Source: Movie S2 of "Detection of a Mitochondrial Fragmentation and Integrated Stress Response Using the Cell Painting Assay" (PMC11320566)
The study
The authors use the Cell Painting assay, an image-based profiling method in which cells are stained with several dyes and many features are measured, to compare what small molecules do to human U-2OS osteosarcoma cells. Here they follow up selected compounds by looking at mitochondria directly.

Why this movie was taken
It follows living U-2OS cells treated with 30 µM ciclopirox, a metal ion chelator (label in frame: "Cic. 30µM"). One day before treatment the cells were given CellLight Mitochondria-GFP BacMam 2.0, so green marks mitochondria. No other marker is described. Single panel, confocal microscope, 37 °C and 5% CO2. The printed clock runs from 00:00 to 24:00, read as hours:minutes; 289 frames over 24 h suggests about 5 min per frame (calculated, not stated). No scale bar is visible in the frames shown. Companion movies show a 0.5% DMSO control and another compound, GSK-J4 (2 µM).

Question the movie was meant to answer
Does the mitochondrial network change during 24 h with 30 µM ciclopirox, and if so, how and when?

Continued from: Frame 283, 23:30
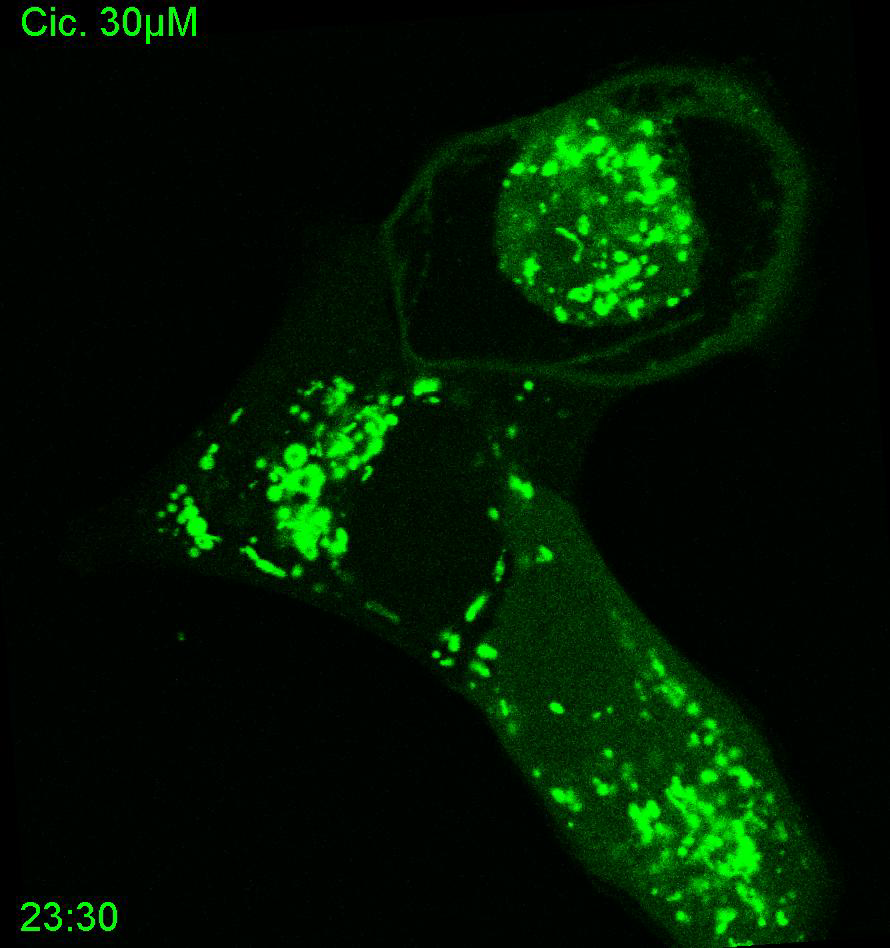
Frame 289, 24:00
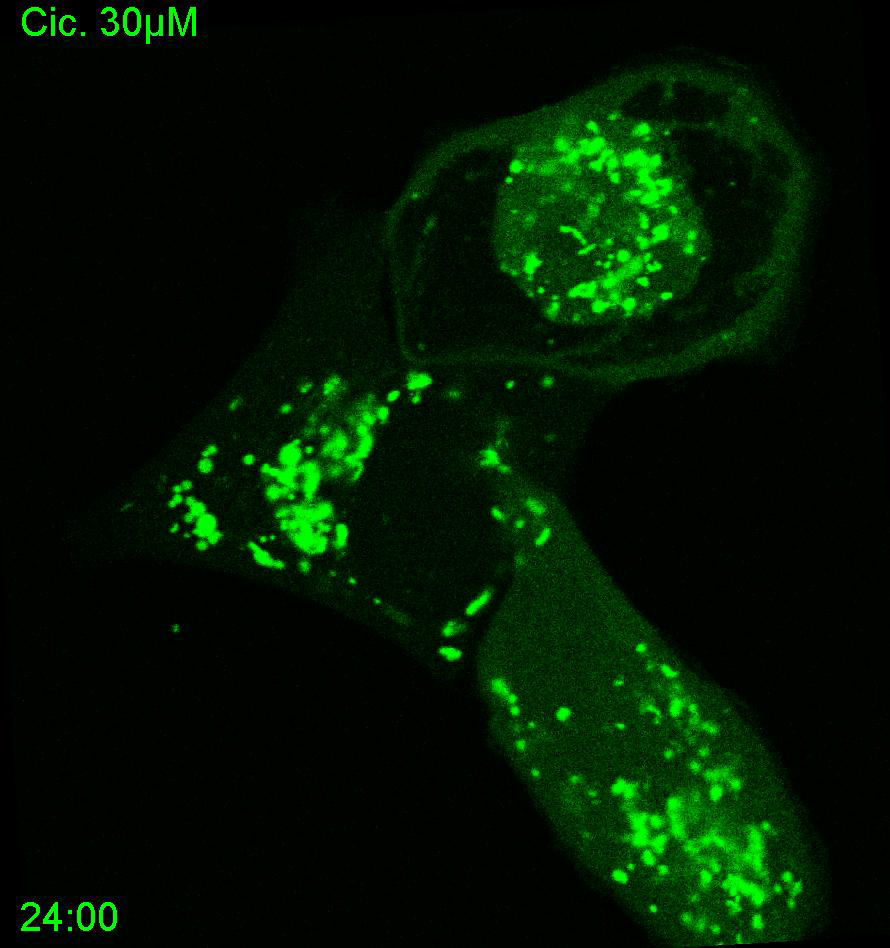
All three cells end the day with short, mostly separate mitochondria that still shift about, and this last half hour brings little net change. In the lower cell, rods and dots line up along its outer flank from 23:45 to 23:55, probably on microtubules, but form no lasting tubule. The left cell keeps its perinuclear cluster and the slender rod on the far side of its nucleus. Its hollow-centred mitochondria are less distinct by 24:00, when partial defocus also blurs the other cells, so their loss can't be inferred. The upper cell retains its vacuoles and its short tubule; the other two no longer have large ones.

Over 24 hours, then, the networks moved reversibly at first, and vacuoles appeared in all three cells between about 5 and 6 hours. Mitochondria shortened from about 8–10 hours in the upper cell and about 11–14 hours in the lower and left cells, with partial recovery in the left cell. DMSO-treated cells keep long tubules to 24 hours and form no such vacuoles, so reporter load and imaging alone don't explain these changes. The delay would suit gradual depletion of iron-dependent proteins, although this movie doesn't measure them.

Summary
Mitochondria form a network set by fusion, fission and movement along microtubules; matrix GFP shows its shape and position, not its function. Ciclopirox binds iron, which respiratory-chain proteins need; in other cells it lowers respiratory-chain subunits over days [PMC8508512], so stress should build gradually.

For about six hours, all three cells mostly kept rods or tubules. The left cell sent long tubules into its arms and withdrew them, once as the arm itself retracted and regrew, and the lower cell's ring broke and rejoined. Between about 05:05 and 06:20, reporter-free vacuoles appeared in all three cells. They filled much of the upper and left cells by 08:10–11:25, subsided in the lower and left cells by about 16:00–19:00, and stayed in the upper cell. The upper cell's mitochondria shortened from about 8–10 hours. From about 11:25, tubules in the left and lower cells shortened, and by 14:30 all three cells held mostly short rods and dots. More fission, less fusion, or both could produce this. The left cell partly rebuilt tubules (15:20–18:00), lost them by 20:45, then packed thick rods into a perinuclear cluster. At 24:00 the networks were fragmented but still moving, and no cell had visibly died.

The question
Yes: the network changes from connected tubules to mostly short, separate mitochondria, most clearly between about 11:25 and 14:30. The share of mitochondrial length in long connected pieces falls in the left cell from about 0.6 at 6–8 h to 0.2 at 14–16 h, and in the lower cell from about 0.6 at 4–6 h to near zero after 12 h. The upper cell, which began with many short rods, falls from about 0.45 to near zero after 14 h. In the DMSO movie the same measure stays between about 0.3 and 0.5 for 24 h. Blur isn't the whole cause: the left cell's mitochondria stay about as sharp as at the start, and sharp frames of the lower cell at 12:50, 14:15 and 20:45 also show short rods. The change is uneven and partly reversible, as the left cell shows at 15:20–18:00.

The movie answers whether and when for these cells, and the DMSO comparison supports a treatment effect. It can't separate fission from lost fusion, and three cells are few.

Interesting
Vacuolation precedes clear fragmentation by hours, in all three cells, and DMSO-treated cells show nothing comparable. Iron chelators expand the endoplasmic reticulum into large vacuoles in breast cancer cells, with fragmented mitochondria around them [PMC5883539], so dilated ER is a strong candidate; swollen endosomes, lysosomes or macropinosomes remain possible. I am confident of the vacuoles, fairly confident of a treatment effect, but not of their identity. An ER-lumen marker, LAMP1 labelling, dextran uptake and an iron-supplement rescue would test this.

Diffuse GFP rises in all three cells, roughly three- to fourfold in the left and lower cells. The brightest control cells show no comparable rise. Reduced import into depolarised mitochondria could leave reporter in the cytosol, but rising BacMam expression, cell shape or focus could do the same. My confidence in an import defect is low to moderate. TMRM imaging, and blots for unprocessed reporter with expression-matched controls, would test it.

No rounding or division is evident over 24 hours, whereas in the DMSO movie two cells round up near 12:15 and 13:45, as cells do for mitosis. Ciclopirox inhibits iron-dependent ribonucleotide reductase [PMC8508512], which makes DNA precursors, so chelation could stall the cell cycle. Three cells make this weak evidence. A cell-cycle reporter or EdU labelling, with DMSO and iron rescue, would test it.

